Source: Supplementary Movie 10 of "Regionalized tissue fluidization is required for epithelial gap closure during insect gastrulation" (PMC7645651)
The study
The authors film embryos of the red flour beetle Tribolium castaneum during gastrulation. They study how the serosa, a non-dividing extraembryonic epithelium, spreads over the egg surface, using live imaging, cell shape measurements, laser cuts and gene knock-down.

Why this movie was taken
It shows a knock-down embryo, to compare with wild type. Tc-zen1 encodes a transcription factor with an early role in specifying serosal fate. The embryo was co-injected with Tc-zen1 double-stranded RNA and GAP43-eYFP mRNA, which labels cell membranes (grey; brighter means more signal). It was imaged by light-sheet microscopy from 5 views, which were fused, and the egg surface was unrolled into a flat map. Single panel: anterior left, ventral in the middle, so the top and bottom edges are dorsal. Unrolling distorts sizes, most of all away from the middle. The clock is hh:mm, from 00:00 to 11:45 over 142 frames (about 5 min apart, worked out from the clock). There is no scale bar in the frames.

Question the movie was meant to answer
How do the cells and tissues at the egg surface change in shape, size and position over time when Tc-zen1 is knocked down?

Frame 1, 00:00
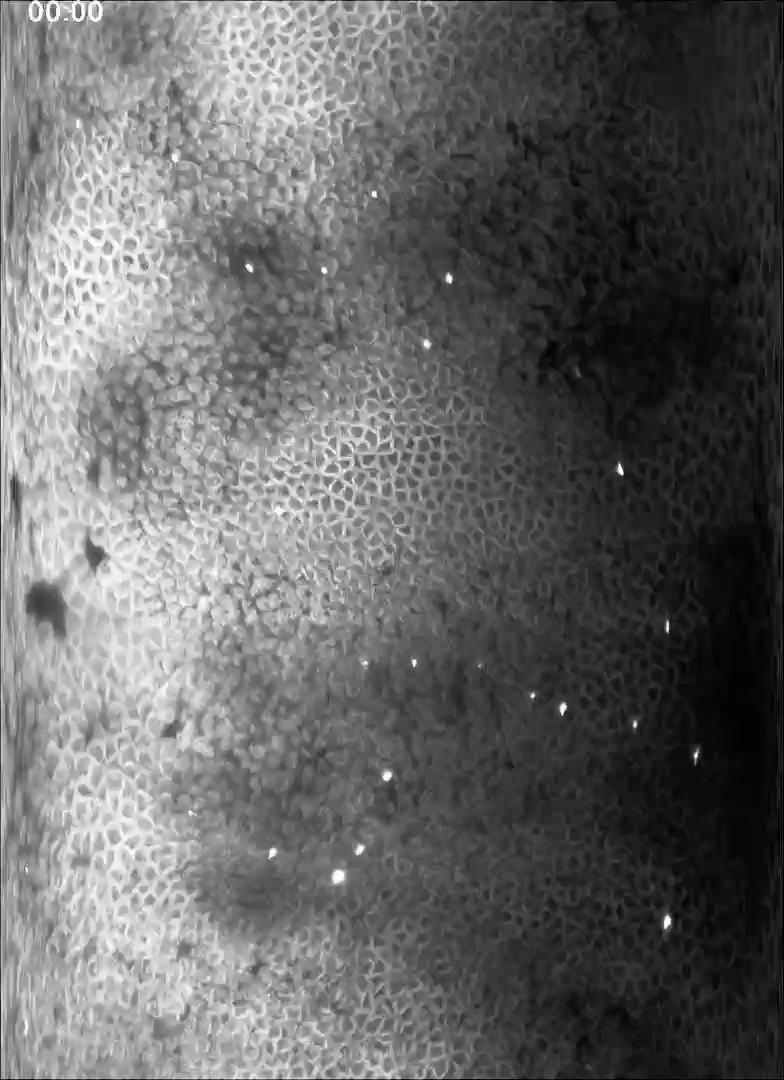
The embryo is at the blastoderm stage: a single epithelial sheet wraps the yolk, and GAP43-eYFP in the plasma membranes outlines small, closely packed polygonal cells over most of the egg. In wild-type Tribolium, an anterior-dorsal cap of this sheet becomes serosa. Those cells stop dividing, flatten and spread over the whole egg, while the remaining cells condense ventrally and posteriorly into the embryo, with amnion at its margin. The serosa then closes over the embryo beneath it. Tc-zen1 helps specify the serosal cap, so its knock-down tests how the surface is remodelled when that fate is reduced or lost.

At this point no tissue border is visible, and no anterior region of clearly enlarged, flat cells stands out. That fits lost serosal identity, but the stage may simply be too early for the fates to look different. Some patches show rounded, filled profiles instead of outlines; these could be cells rounding for division or membranes cut at another depth by the projection. The anterior-to-posterior fall in signal probably reflects uneven mRNA spread or imaging, not fate. Two dark gaps near the anterior ventral surface may be places where the sheet is interrupted, perhaps injection damage.

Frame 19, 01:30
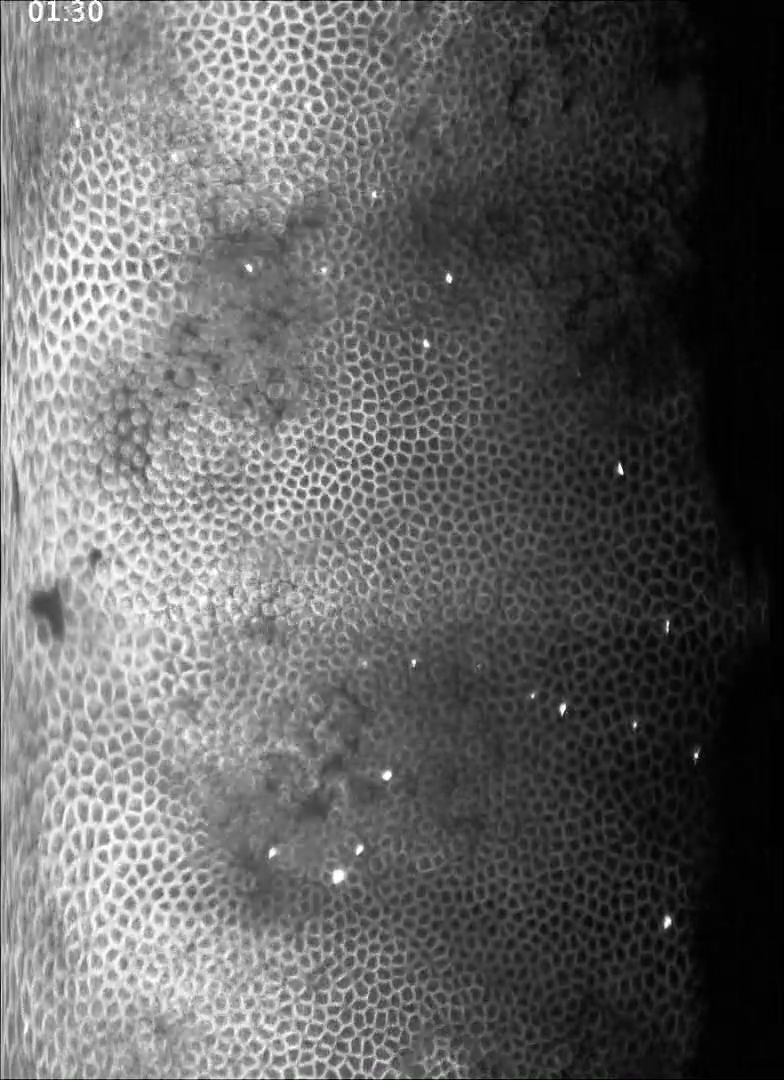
The blastoderm is settling into an orderly epithelium. Irregular, partly broken GAP43-eYFP outlines become continuous and evenly polygonal, first clearly at about 00:45, while the cells largely keep their positions. This probably reflects cells completing their lateral membranes and tightening junctions, perhaps at the end of cellularisation or after a recent division, though clearer focus could contribute.

The rounded profiles stay in the same patches for over an hour, so my earlier suggestion of division is weaker; they are more likely cell tops cut at a shallow depth. Some give way to outlines or blurred patches by 01:30, as the sheet shifts in depth. At the posterior pole, the signal edge moves progressively anteriorward from about 00:30, suggesting that the blastoderm is drawing away from the eggshell or out of the mapped layer.

The smaller anterior gap narrows while the larger one persists. Anterior cells look somewhat larger than posterior ones, but they grade together without a sharp border, so no distinct serosal cap is visible yet.

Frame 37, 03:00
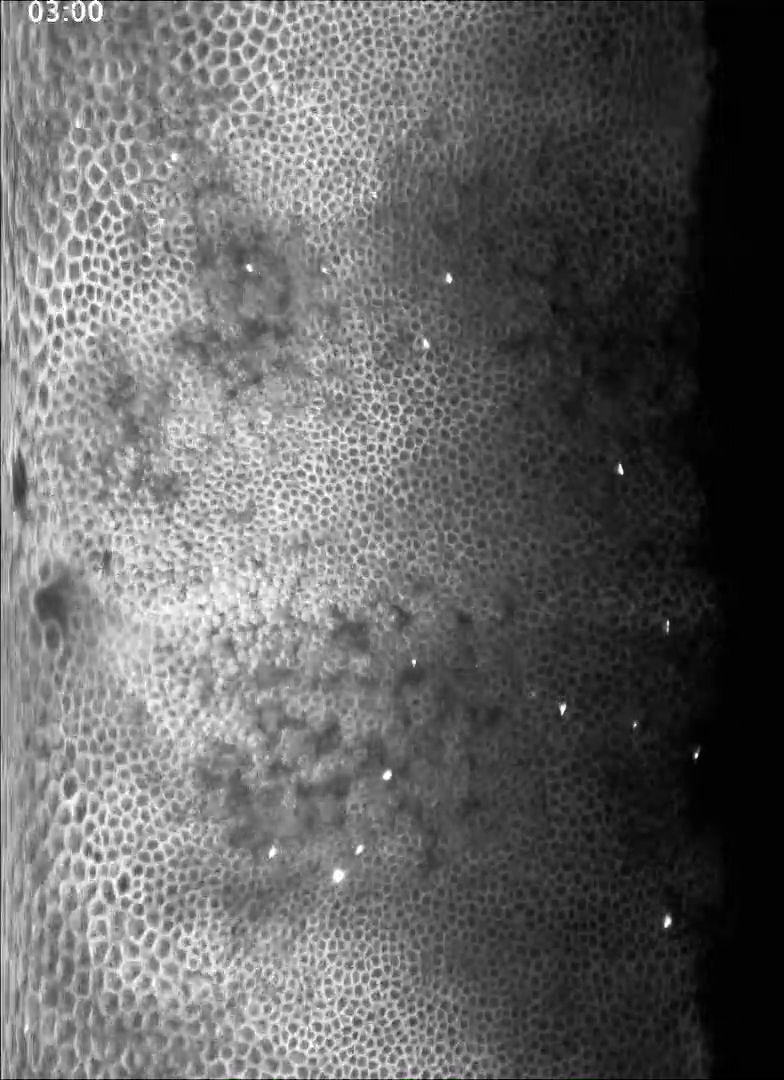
The embryo is splitting into two cell populations, as most of the blastoderm divides while an anterior-dorsal cap does not. GAP43-eYFP outlines first become smaller around 01:45 in ventrolateral and posterior-dorsal patches, and the change then spreads. Anterior-lateral cells, still large at 02:00, follow: in the next 15 minutes their typical outlined area halves as clusters of small cells replace large ones. There is no broad movement that could crowd them, so division is the likely cause, though frames five minutes apart do not catch mitosis itself. Dark, branching gaps open in the changing areas and mostly close posteriorly by 03:00, probably because cells round up or the sheet briefly buckles out of the mapped layer.

Only the anterior-dorsal cells, and perhaps those at the anterior tip where the map is least reliable, stay large. By 03:00 they are nearly three times the area of mid-dorsal cells and meet them at a fairly sharp border, a little over a third of the way back along the dorsal side. In wild type, leaving the division cycle distinguishes serosa from embryonic rudiment. Here the cap need not be serosa, because after strong Tc-zen1 knock-down a reduced anterior zone of undivided cells still remains and is thought to become amnion (PMC11274815).

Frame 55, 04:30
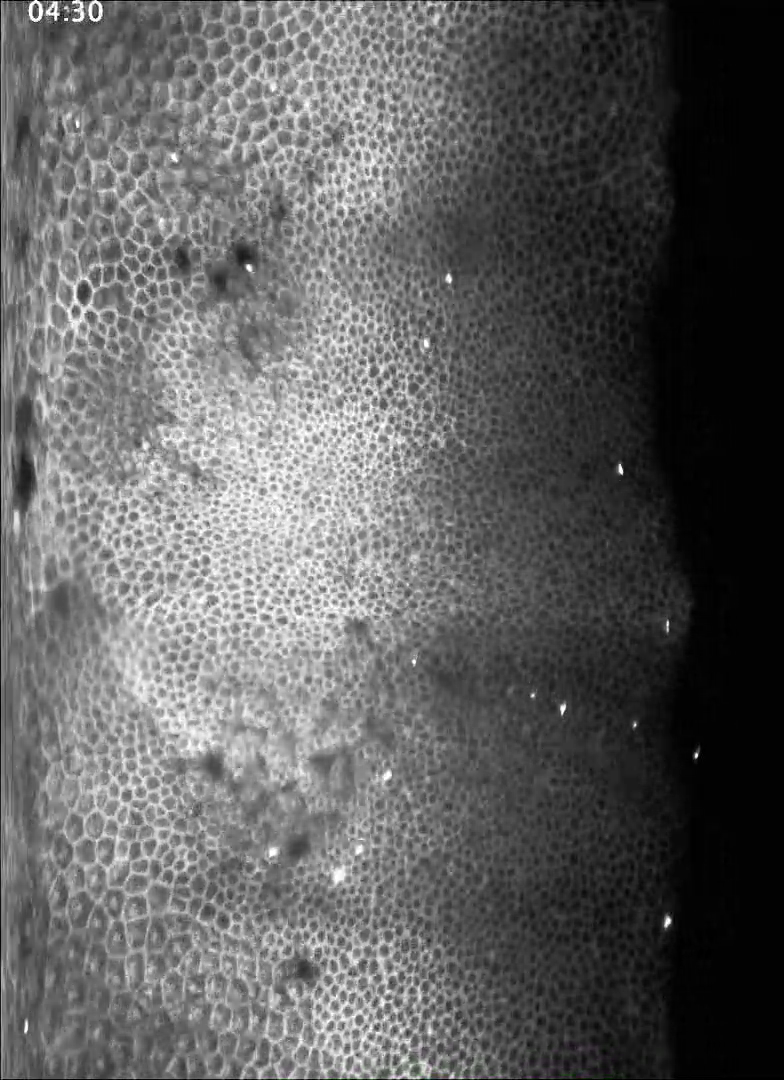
The sheet is now becoming asymmetric from dorsal to ventral: cells around the anterior half spread and flatten while ventral cells pack more tightly. The change is slight until about 03:30, then clear from 03:45. It is strongest in anterior-lateral cells, whose outlined area grows by more than half between 03:00 and 04:30 although they were among the last to become small, so they probably flatten after dividing. The undivided anterior-dorsal cells widen too, and those near the posterior end modestly. Mid-dorsal cells, by contrast, are still almost as small as at 03:00, so flattening does not start everywhere dorsally at once, and the size border of 03:00 is blurring at the sides.

This spreading, which includes cells outside the undivided cap, argues against a normal serosa advancing as a separate sheet. In earlier Tc-zen1 knock-down work, serosal identity is lost and amnion spans the dorsal side (PMC11274815), so these are probably presumptive dorsal amnion, though membranes alone cannot confirm it.

The posterior edge retracts further, least near the ventral midline, perhaps as the embryo begins condensing. Lateral blurred patches shrink but leave a few discrete dark gaps, probably local dips or breaks in the sheet.

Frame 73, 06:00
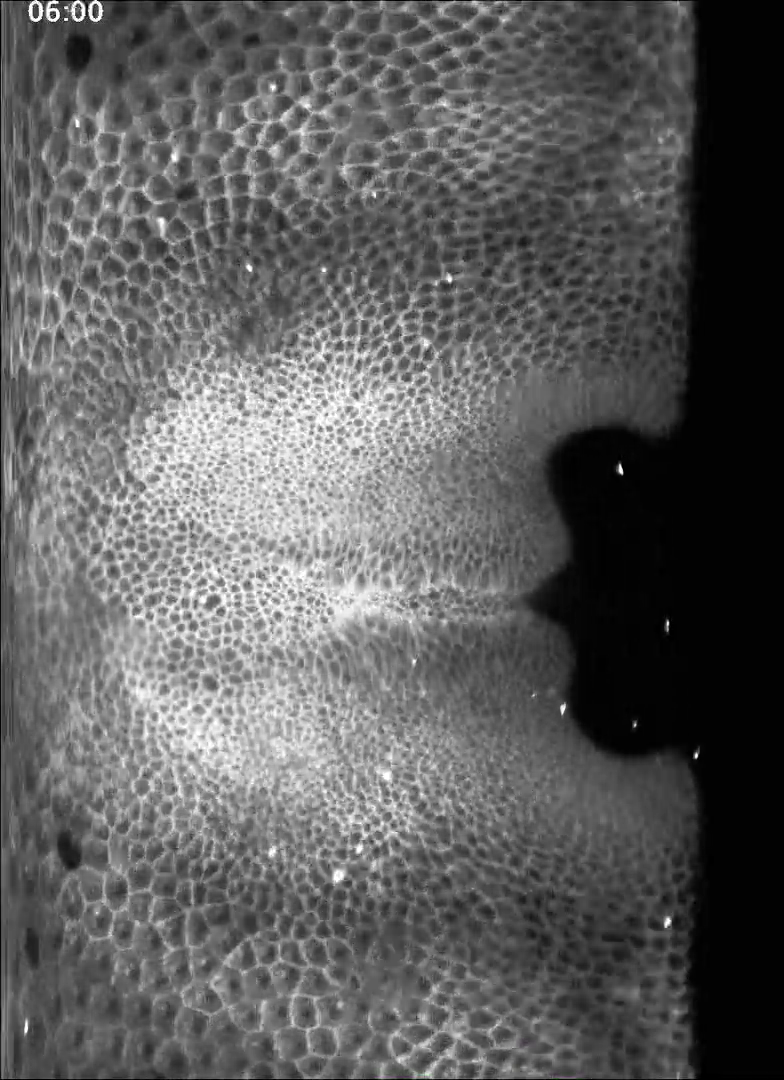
The embryo is now gastrulating: ventral tissue condenses and folds inward while dorsal tissue stretches thin to cover the area it gives up. By 05:00 a longitudinal strip has appeared along the posterior ventral midline, flanked by shallow grooves. It narrows by 06:00, with neighbouring cells elongated toward it, as expected if presumptive mesoderm is sinking in.

The posterior ventral margin also indents, just before 05:00 on one side of the midline and later on the other. By 06:00 it is a deep, two-lobed notch rimmed by densely packed, blurred cells. The germ rudiment is probably bending into the yolk: in wild type a primitive pit forms here by apical constriction and deepens into the posterior amniotic fold (PMC6794076). The notch therefore need not be a hole.

The dorsal side changes most. Mid-dorsal cells, which had stayed small, begin to widen by about 05:00 and reach four to five times their outlined area by 06:00, many posterior ones lengthening along the body axis. The dorsal posterior edge moves back toward the posterior pole from about 05:00, so only the ventral edge goes on withdrawing. Lateral cells converge toward the ventral midline at the same time, so condensation perhaps pulls the dorsal sheet as well as its cells flattening actively. Cell size still grades into the compact embryo without a sharp serosal border, supporting dorsal amnion. Most lateral gaps have closed.

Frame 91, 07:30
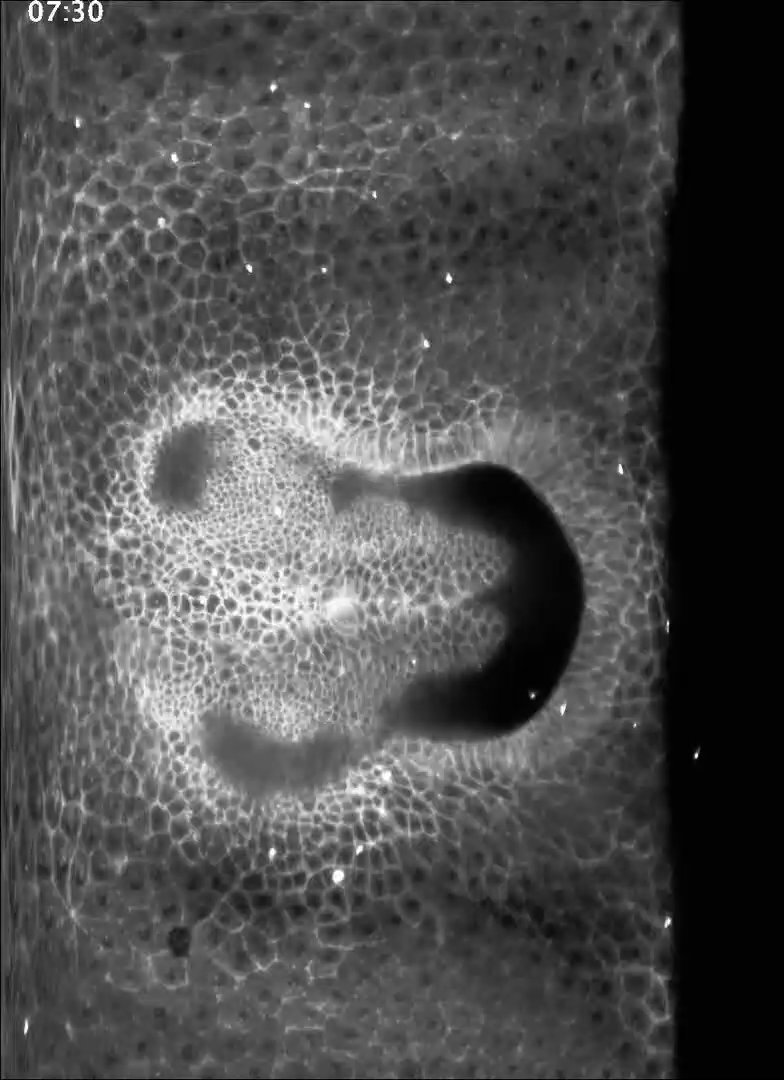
The embryo is now folding into the yolk while surface epithelium draws over its posterior end. The pit becomes enclosed at about 06:30, when tissue from around the posterior pole joins its two sides. This rim then advances anteriorly, more slowly after 07:00, with its cells elongated toward the opening. The pit becomes a horseshoe around the tail and extends forward along both flanks. Its graded edges support a deep fold, so my earlier notch is probably the forming posterior amniotic fold.

From about 07:00 the lateral head tissue also sinks, first on one side and then both. By 07:30 these depressions approach or join the horseshoe arms, while the anterior head still grades into larger surface cells without an obvious anterior fold. In wild type the spreading serosa helps close over the embryo; here the covering sheet is probably amnion.

The ventral strip narrows to a thin seam, consistent with mesoderm internalising. Dorsal cells broaden further and their GAP43-eYFP outlines fade, probably as they thin.

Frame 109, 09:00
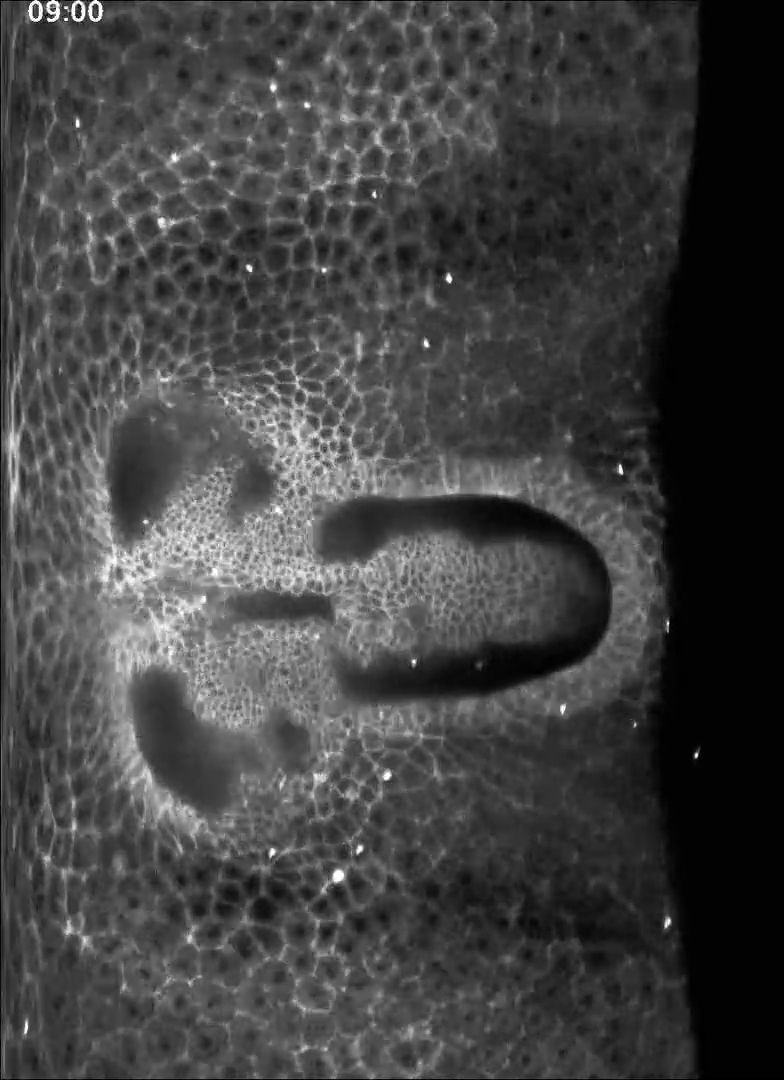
The embryo is now narrowing and lengthening as a germband inside its fold. The trunk narrows markedly toward the midline and its tip extends posteriorly, losing its central indentation, as expected from convergent extension. The fold's lateral rims also draw inward, but its posterior rim reverses: by 09:00 it has given back about half of the ground it gained over the tail between 06:30 and 07:30, probably pushed or stretched by the tail. The fold therefore becomes a long U rather than closing over the embryo.

From about 08:10 a pit opens on the midline at the front of the trunk, then lengthens anteriorly into a slit by 09:00 as the larger midline cells of the head disappear from the surface. This is probably head mesoderm internalising, though membranes alone cannot identify it.

The lateral head depressions shift anteriorly into deep crescents, with neighbouring surface cells elongated toward them. On one flank a patchy, dim strip nearly links the depression to the trunk fold around 08:00, but it then breaks up, cells fill the space between, and by 09:00 a separate pit lies behind each head lobe. The anterior midline remains continuous with the surface sheet, so no complete anterior fold covers the head, consistent with missing serosa.

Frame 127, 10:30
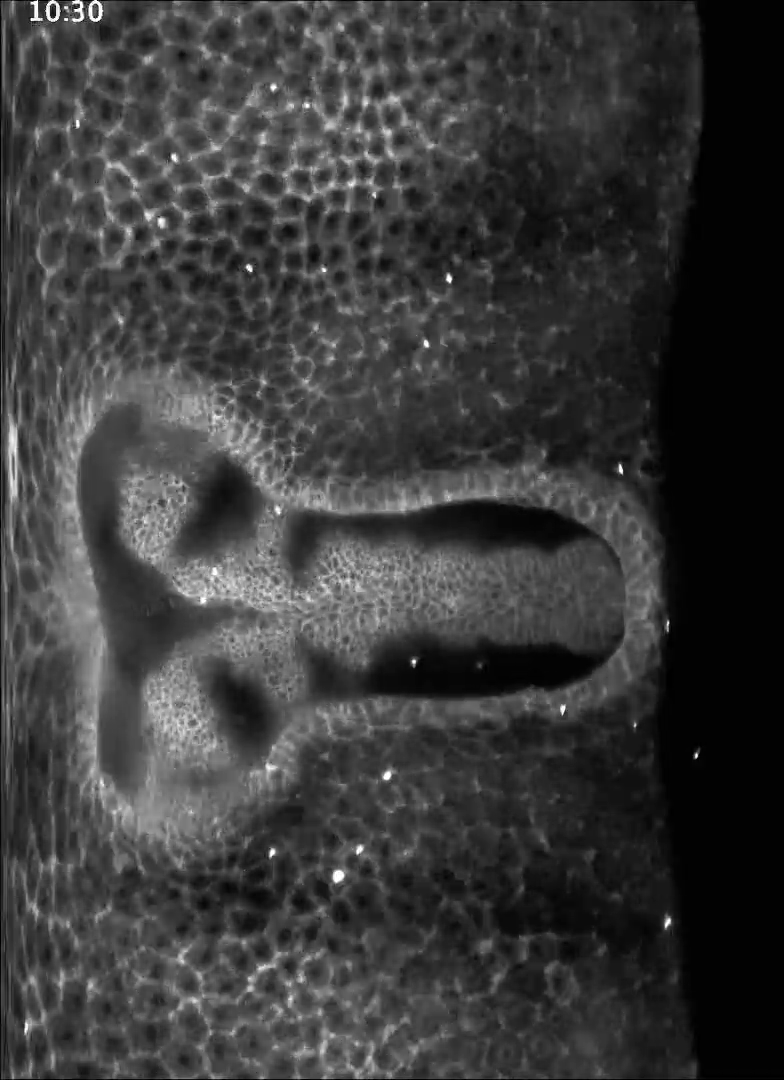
The embryo's head is now outlined as two lobes while the germband goes on lengthening. By about 09:30 the midline slit opens anteriorly into the head crescents, so one groove separates the head from the surface sheet. My 09:00 argument from an intact anterior midline therefore no longer holds, although the groove's front rim shifts anteriorly instead of advancing over the head. That still differs from serosal closure, and surface cells elongate along or toward this rim, probably as it is drawn inward.

Behind each lobe a pit deepens, first on one side and by 10:00 on both, and the lobes become rounder and more compact. They are probably bending into the yolk. The slit meanwhile narrows to a seam from its trunk end forward, consistent with ectoderm meeting over internalised mesoderm.

The tail extends slightly and pushes close to the posterior rim, but the trunk fold stays open. Lateral bridges still separate it from the head groove. Dorsal cells remain broad, with no renewed spreading over the embryo.

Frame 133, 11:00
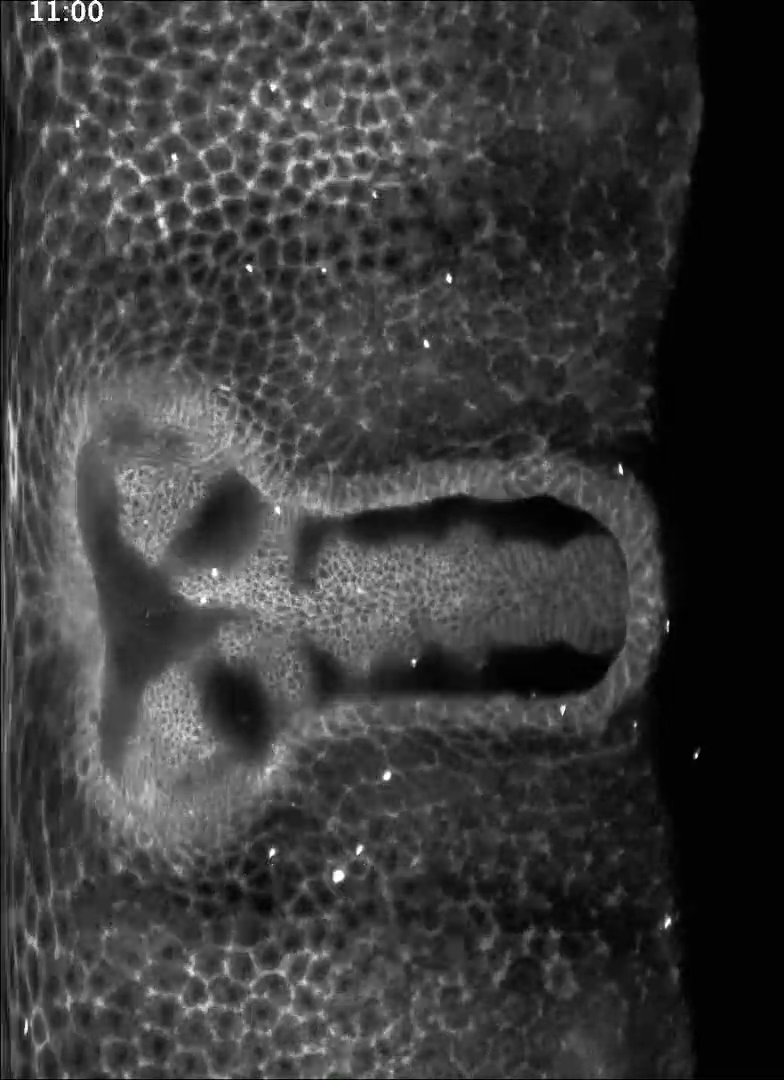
The germband is beginning to show slight repeated relief along its trunk while its head keeps folding. Apart from one older bulge near the front of one flank, both trunk edges are fairly smooth at 10:30. At 11:00 they look scalloped, with several shallow bulges along each flank. The 10:45 frame shows a milder version, but at 10:50 and 10:55 the edges are nearly smooth again and the trunk looks narrower, so the 10:45 and 11:00 frames probably sample a slightly different depth. Early segmental shaping of the ectoderm and underlying mesoderm is possible, but it cannot yet be separated from that shift, and membranes alone do not show segment identity. The cleft between head and trunk also reaches further toward the midline on one side.

In the head, the pits behind the lobes persist, one becoming rounder, and the lateral ends of the groove shorten as bright surface tissue appears over them. This local narrowing may mean the rim is drawing over the head's sides, but the groove's middle stays open.

The tail and posterior rim barely move, and the rim keeps its width, its elongated cells lying across the fold, perhaps as tissue bends over the edge. Trunk closure still does not progress.

